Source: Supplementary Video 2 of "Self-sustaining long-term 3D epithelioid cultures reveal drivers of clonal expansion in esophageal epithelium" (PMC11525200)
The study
The authors develop a method for culturing sheets of primary epithelium from small tissue pieces (explants) placed on permeable membrane inserts, mainly from mouse esophagus, and use the cultures to study epithelial cell behaviour over long periods.

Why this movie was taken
It is part of the basic description of the culture method. One esophageal explant from a Rosa26-mTmG mouse was plated on an insert. No Cre treatment is mentioned, so cells should carry the red membrane reporter mTomato. The colours are not different markers: they show mTomato fluorescence intensity with the Fiji Rainbow lookup table (in these frames black/blue appears low, green intermediate, red high). Single panel, whole-well view, Incucyte live imaging (4x objective). Six frames, labelled from Day 5 to Day 18; days are presumably counted from plating. Scale bar 1,000 µm. The standard protocol removes explants about a week after plating; the caption does not say whether this was done here.

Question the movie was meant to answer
What happens on the insert over the days after a single explant is plated, and how does the distribution of mTomato signal across the well change, if at all?

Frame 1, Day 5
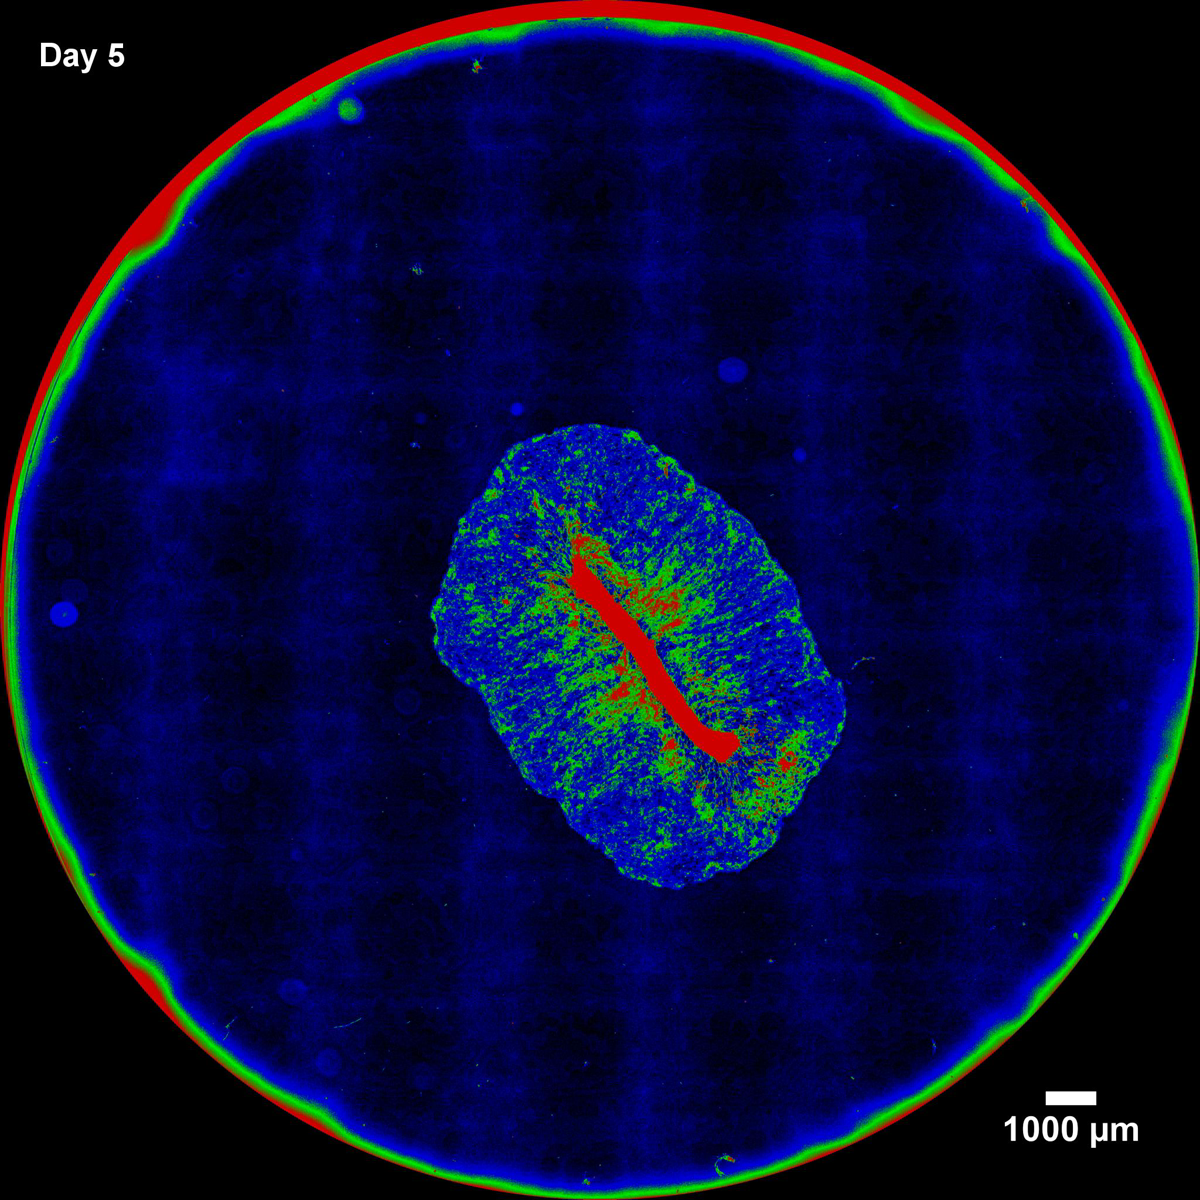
Mouse esophageal epithelium is a stratified squamous tissue. Progenitors in its basal layer divide, and their daughters either stay basal or differentiate and move up toward the surface, where they are shed. Plating a strip of this tissue on a permeable membrane gives its epithelium a free edge, and in epithelia generally keratinocytes respond by crawling outward while proliferation replenishes the sheet behind them. Every cell should carry membrane mTomato, so intensity does not mark cell types; it probably reports how much membrane is stacked or packed at each point, through layering, cell density and cell spreading. The experiment asks whether one explant can populate the whole insert, and whether the resulting sheet becomes uniform.

By Day 5 the explant, about 5 mm long, has already seeded a continuous sheet that extends roughly 3 mm from it on its long sides, with a sharp, coherent margin that suggests collective rather than single-cell spreading. mTomato is strongest in the thick explant, intermediate in patches and radial streaks beside it, and lower in the outer sheet, where cells are probably flatter or less layered. A broken rim of stronger signal lines the margin itself, perhaps where edge cells ruffle or pile up. The streaks may follow the direction of outward movement. The sheet covers only about 12% of the insert; the bright outer ring is probably signal from the insert wall.

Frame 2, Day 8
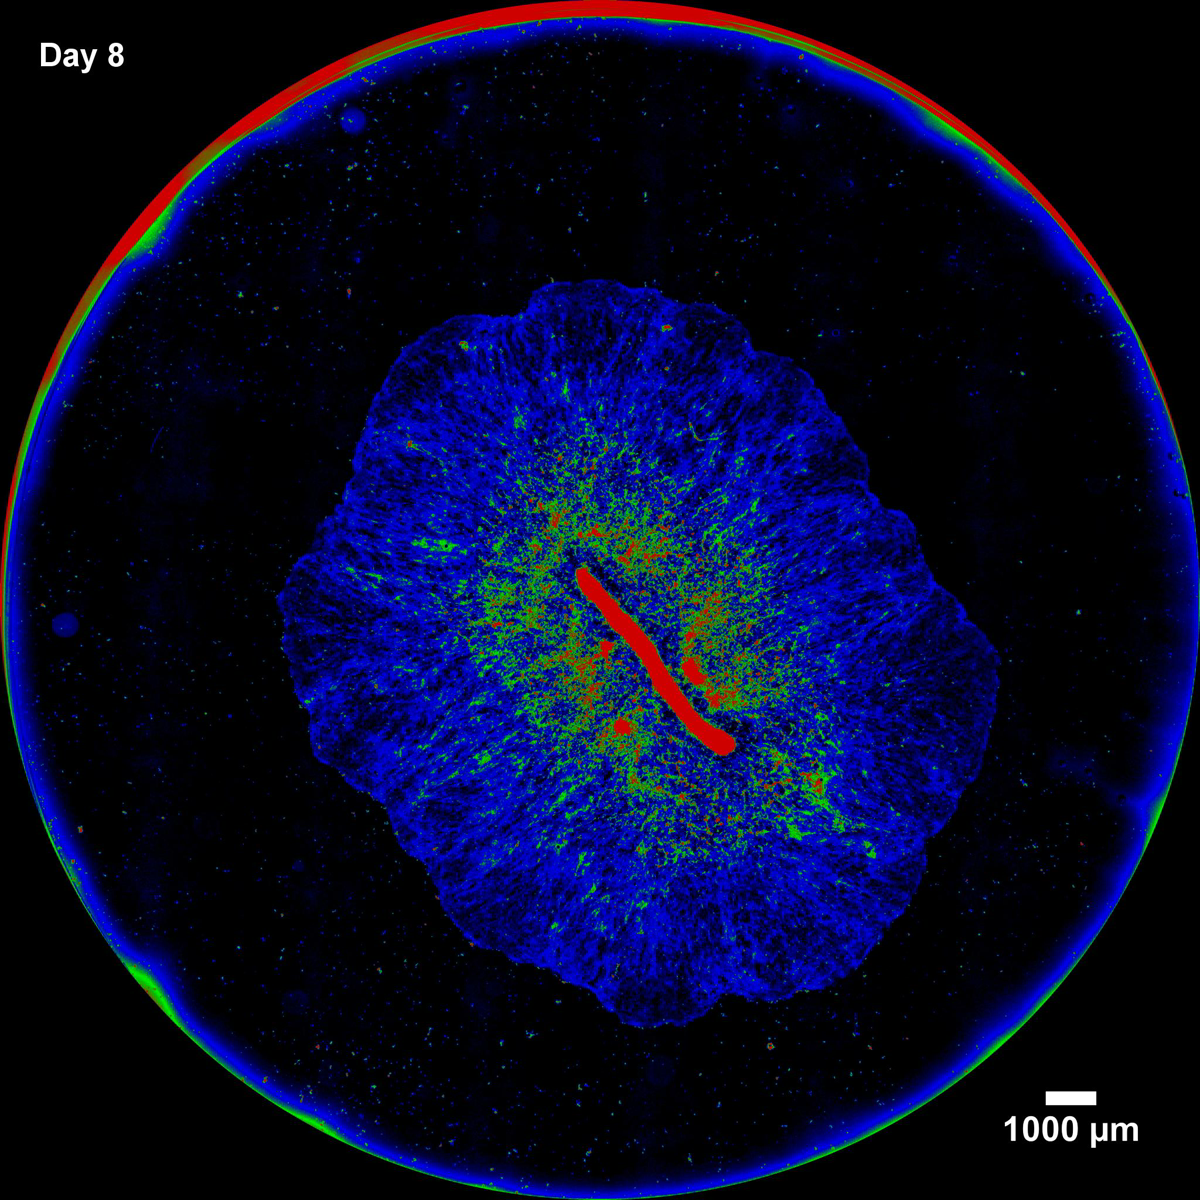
The epithelium has kept expanding as one connected sheet. Its front has moved outward by about 3 mm on all sides in three days, roughly 1 mm per day, and the covered area has nearly tripled. If cell density had held constant, that would take about 1.5 population doublings, so proliferation probably supplies much of the growth. The weak mTomato in the outer sheet suggests that flattening and spreading also contribute, although the background has dropped too, so intensities are not strictly comparable between days.

The margin is now lobed, probably because some groups of cells advance faster than their neighbours while staying attached. Fine radial texture persists, consistent with cells aligned along the outward flow.

Stronger mTomato now forms a patchy zone around the explant, where cells are probably denser or layered. A narrow dim band directly beside the explant could be thinner epithelium or an imaging effect. The explant remains in place, so it could still be feeding cells into the sheet.

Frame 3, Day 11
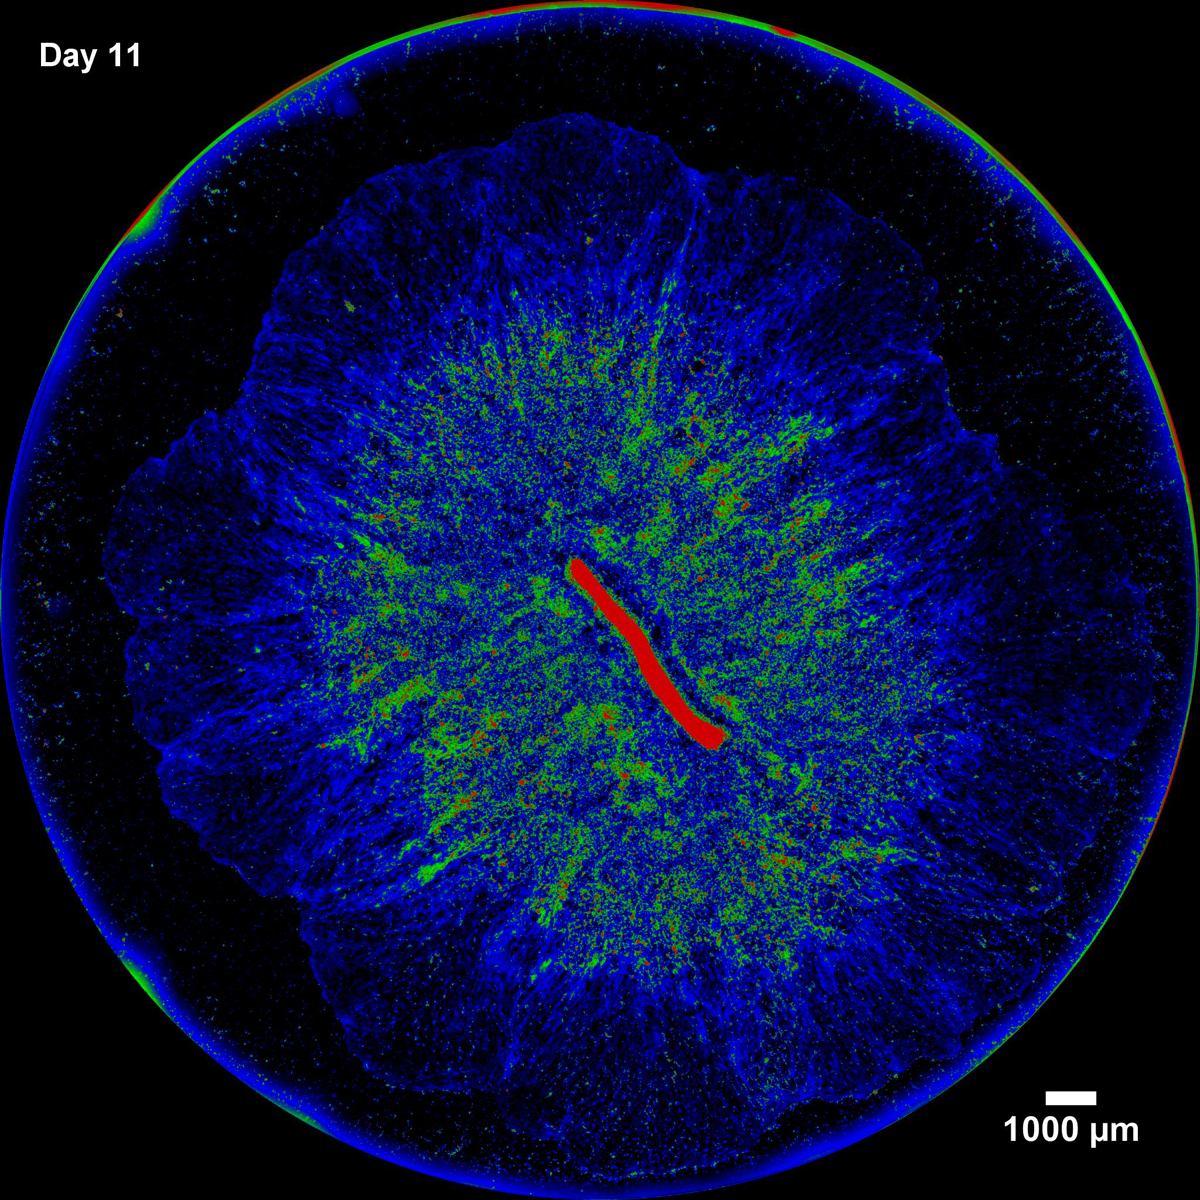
The epithelium is now building a denser sheet behind its moving front. The margin has advanced another 3 mm or so, still about 1 mm per day, and coverage has roughly doubled to about two-thirds of the insert, nearly reaching the wall on its lower side. A steady edge speed despite the larger sheet suggests that crawling at the margin sets the pace, with proliferation probably supplying cells behind it; freely expanding MDCK sheets also keep an edge speed independent of their size (PMC7498264).

Intermediate mTomato now fills a disc about 13 mm across, nearly the whole area the sheet covered on Day 8. Territory that was thin outer sheet then now holds more membrane, either because cells crowded and stratified there or because denser cells moved outward. Within about 4 mm of the explant, part of the Day 8 pattern is still in place on the insert, which argues against wholesale outward flow near the centre but leaves the outer disc open. The strongest patches beside the explant have faded, so the centre is more even, perhaps through local redistribution or shedding.

The lobes have become fans of weak signal, probably spread cells, separated by stronger radial seams where neighbouring streams may converge. The explant has not been removed.

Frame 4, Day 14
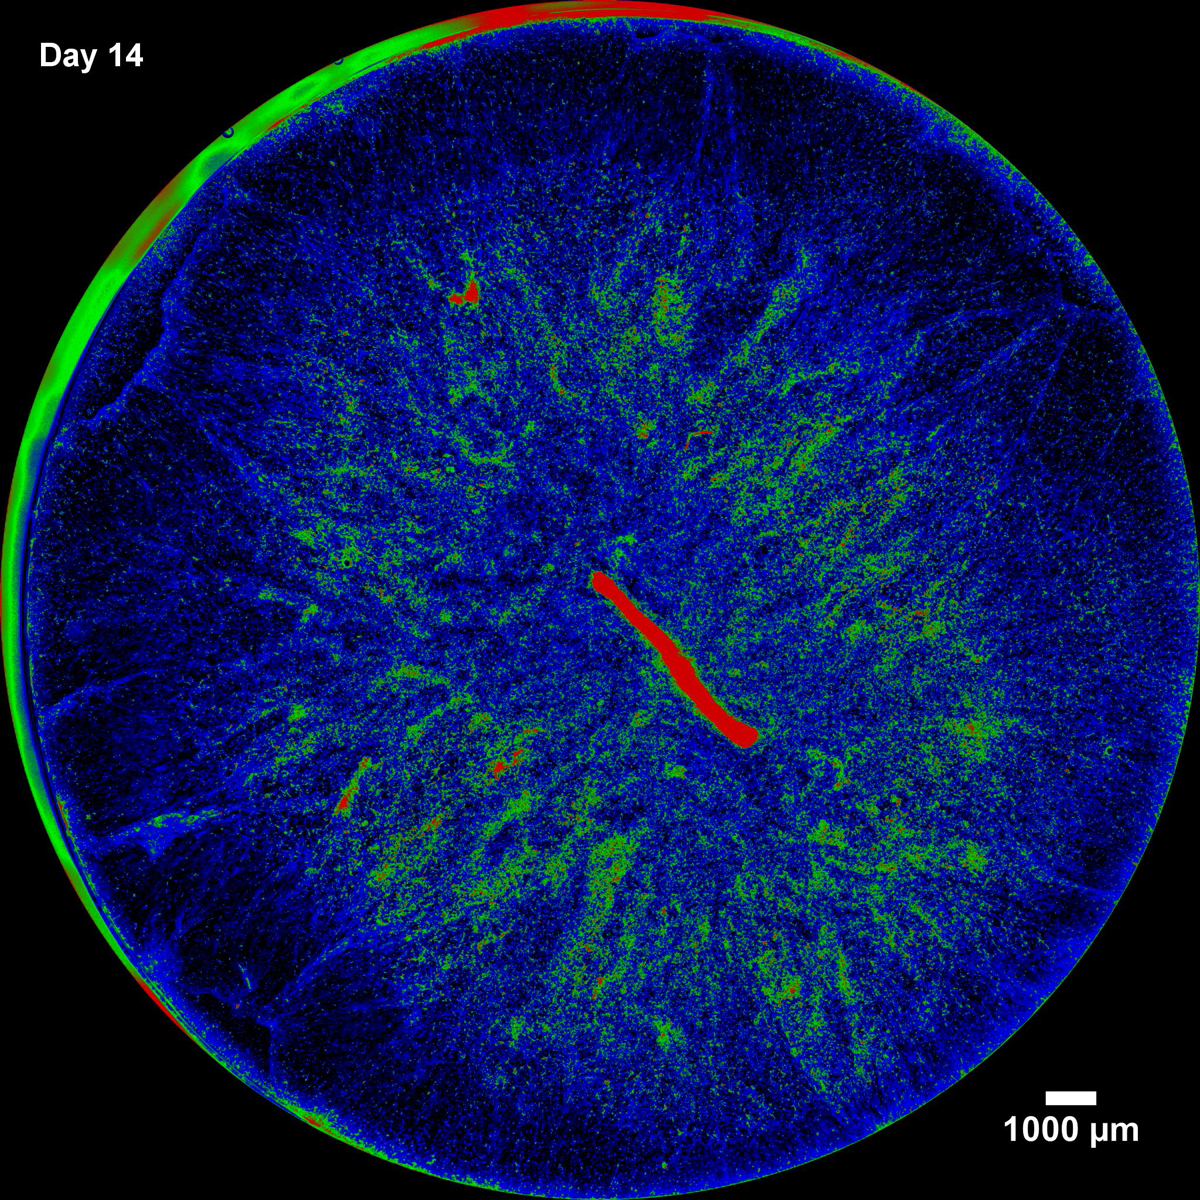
The epithelium has now colonised almost the whole insert, so the tissue is switching from outward expansion to filling in. Nearly all of the free margin has met the wall. Two gaps remain clear: a long narrow bay, lined by a front with stronger mTomato where cells are probably crowding or thickening, and a smaller pocket, about 1 mm wide, a quarter of the way round the wall from it. Neighbouring lobes have closed the notches between them, leaving radial seams that run out to the wall close to where the Day 11 notches lay, probably denser tissue where streams converged.

While the margin advanced, the interior stayed put. Much of the Day 11 pattern of stronger and weaker mTomato is recognisable at the same places on the insert, out to roughly 8 mm from the explant, with no sign of stretching outward. Expansion was therefore concentrated in the outer sheet, which fits an edge-driven process, though basal cells could still slide beneath a stable pattern.

The zone of intermediate mTomato has widened from about 13 to 15–17 mm but is patchier and falls short of the Day 11 margin, so filling in lags further behind the front. The tissue around the explant is dimmer. Bulk outward flow is an unlikely cause given the fixed pattern; thinning or shedding could explain it, and a change in focus or background could contribute.

The explant remains, its slight displacement matching a shift of the whole insert.

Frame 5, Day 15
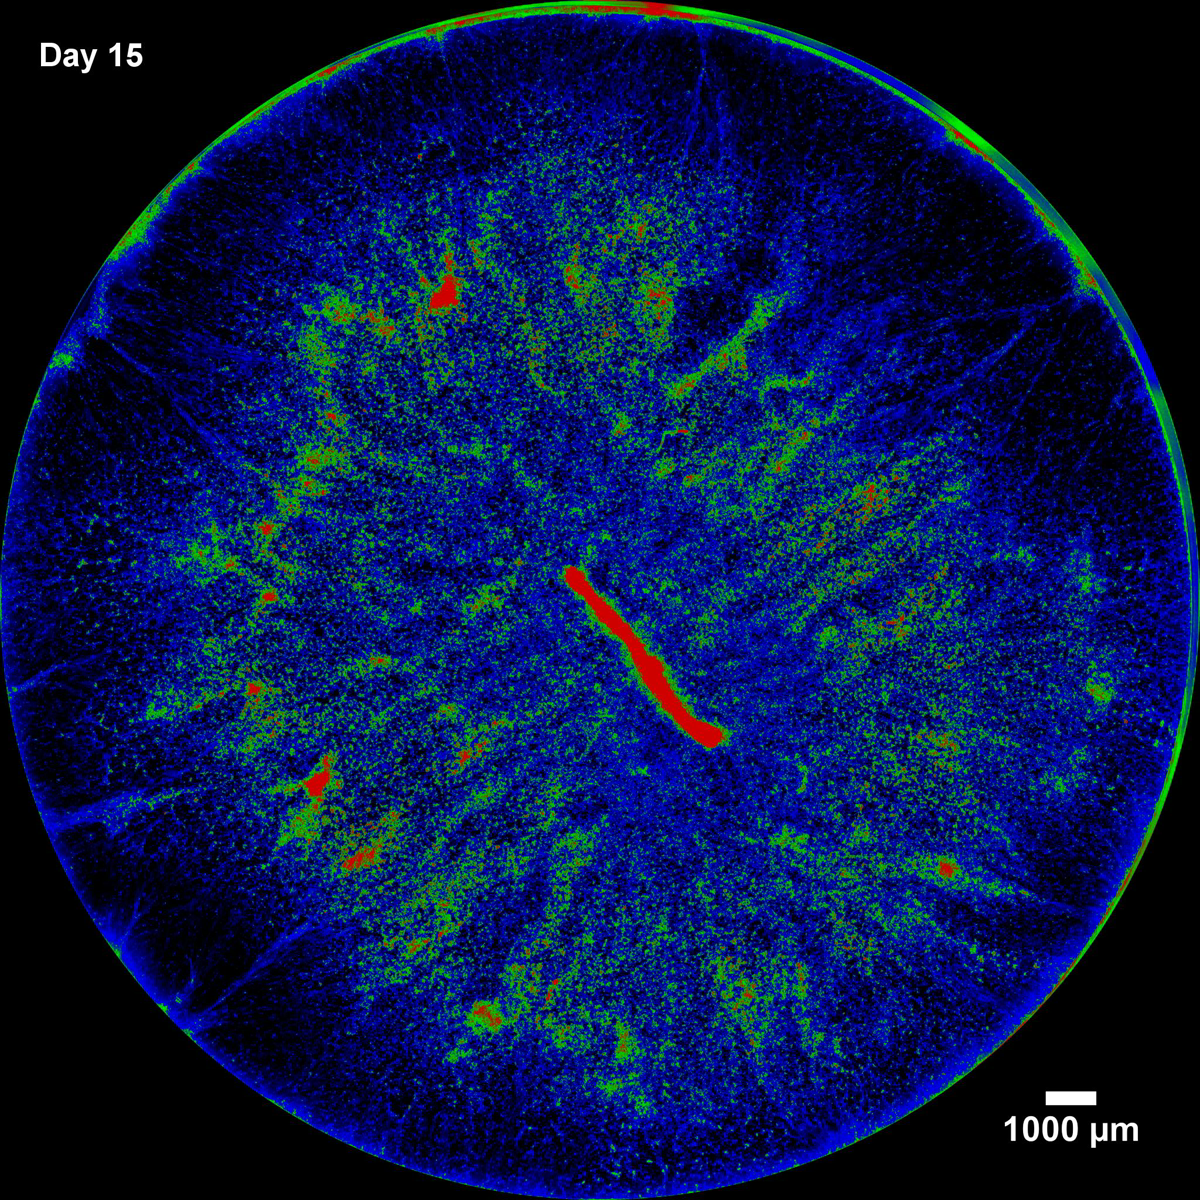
The epithelium has closed almost all of its last visible gaps, so nearly the whole sheet has lost its free edge. Allowing for a shift and slight turn of the insert, the front lining the long bay moved about 0.9 mm in one day and now lies against the wall, except perhaps for a thin sliver, and the smaller pocket has shrunk to a notch where seams meet. This edge advanced at about the earlier pace, so crawling there had not visibly slowed even with most of the sheet confined. The radial seam behind it persists.

Inside the sheet, the pattern has hardly moved since Day 14, so the tissue is changing in place rather than streaming. mTomato has become more ring-like: stronger clusters line the outer part of the intermediate zone, most clearly as a broken arc on the left, while tissue near the explant stays dimmer. The zone now spans about 17–19 mm. Two strong patches already present on Day 14 have stayed in place and enlarged, and a neighbouring one has strengthened, which probably reflects local crowding or layering, though retained differentiated cells could look the same. Weaker patches have also appeared near the right wall. Membrane is therefore accumulating unevenly, and the sheet is covered but not yet uniform. The explant remains.

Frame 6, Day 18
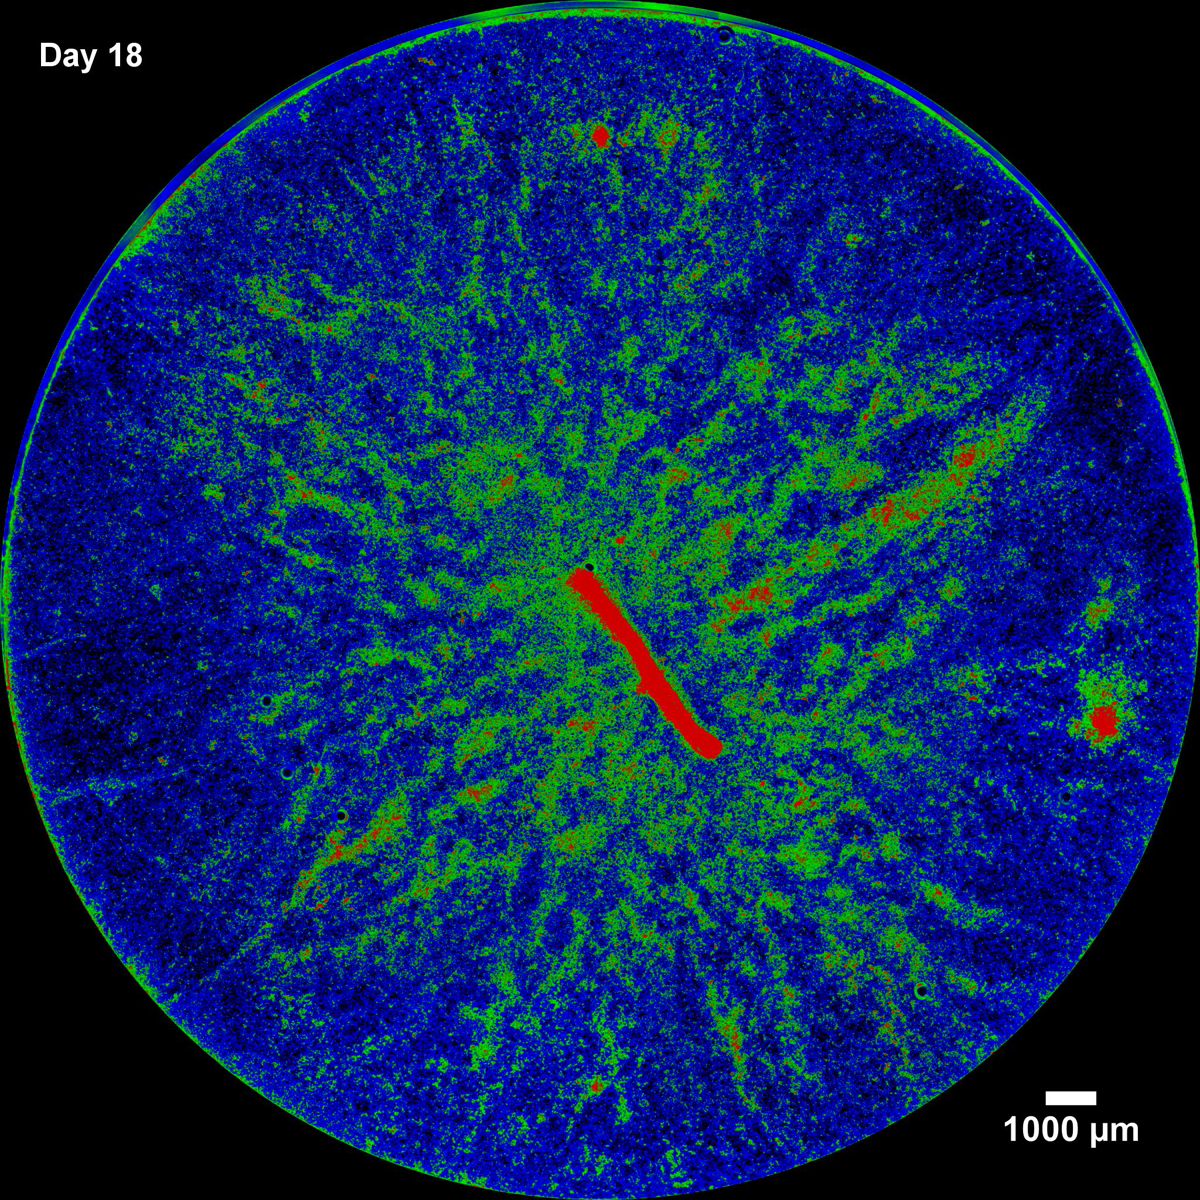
With no free edge left to advance, the epithelium is remodelling as a confluent sheet. The last possible sliver at the wall is no longer visible, and the outer sheet has gained weak mTomato almost to the wall. Continued proliferation and crowding under confinement could explain this, though a higher overall background could produce part of it.

The remodelling is mostly local. Apart from a small turn of the insert, much of the Day 15 pattern is still where it was, so the sheet has not been reshuffled on a large scale in three days. The ring no longer stands out because mTomato has risen most around the explant, and existing radial streaks have strengthened or lengthened into ridges. One, about 7–8 mm long, builds on a Day 15 cluster and extends farther toward the wall. Cells there are probably denser or more layered, in a pattern that may preserve the earlier flow.

The two strongest patches I followed on the left have faded, despite the general brightening; stacked differentiated cells may have been shed or dispersed. Their neighbour persisted within a radial ridge, so the fate of patches differs. The patches near the right wall have strengthened, and a compact new one has appeared near the top wall. The recovery near the explant means the central dimming was temporary, or partly an imaging effect. The explant remains, so it may still supply cells. By Day 18 the insert is covered, but mTomato remains uneven.

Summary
Mouse esophageal epithelium renews itself through dividing basal progenitors, whose daughters stay basal or differentiate, rise and are shed. Plating an explant gives this tissue a free edge. The epithelium responded by spreading as one coherent sheet, probably by collective crawling, with proliferation supplying cells behind. At Day 5 the sheet reached about 3 mm beyond the long sides of the explant. Its front then advanced roughly 1 mm per day, covering about two-thirds of the insert by Day 11 and nearly all of it by Day 14. Almost all of the last visible gaps closed by Day 15, and no free edge was visible at Day 18. The area grew about eightfold from Day 5, equal to roughly three doublings if density stayed constant. Behind the front, membrane mTomato rose in a widening, patchy zone, probably through crowding and layering. From Day 11 the interior pattern largely kept its place on the insert, even while the margin moved another 3 mm. Signal was ring-like by Day 15; by Day 18 it had risen most around the explant and along radial ridges, many built on earlier streaks.

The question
One explant populates essentially the whole insert; Days 5, 8, 11 and 14 show this clearly, and Days 15 and 18 show closure of the remainder. The mTomato distribution also changes. Signal is concentrated in and beside the explant at Day 5, spreads behind a weak outer sheet on Days 8–11, dims centrally and forms a broken ring on Days 14–15, and covers most of the sheet unevenly by Day 18. After Day 11 these are largely changes of strength within a pattern that stays in place. What they mean is answered only partly. Intensity cannot separate cell density, layering, retained differentiated cells and shifts in focus or background. Division, crawling and differentiation are not resolved, and a single explant gives no measure of variability.

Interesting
First, the front advanced steadily while the sheet grew, and the last bay closed at a similar pace, yet between Days 11 and 14 the interior pattern did not stretch outward. Edge crawling may set the speed, with growth concentrated in the outer sheet; MDCK sheets also expand at an edge speed independent of size (PMC7498264). I am moderately sure of the speed and the fixed pattern, and less sure of the cause, because basal cells could move beneath stable upper layers. Blocking division with mitomycin C and tracking basal cells at the edge and interior would test it.

Second, lobes met along radial seams close to the Day 11 notches, some still faintly visible at Day 18, at least three days after near-complete closure. They could be denser or folded tissue between converging streams. The seams are clear; their nature is a guess. Confetti lineage labelling and confocal sections would show whether cells mix across them.

Third, two strong patches on the left faded between Days 15 and 18 while a neighbour persisted in a ridge and others near the wall grew or appeared. This could reflect local stacking followed by shedding at different times. Confidence in the cause is low, because intervals are long and focus may vary. Frequent imaging, KRT14/KRT13 staining and counting of shed cells would test it.

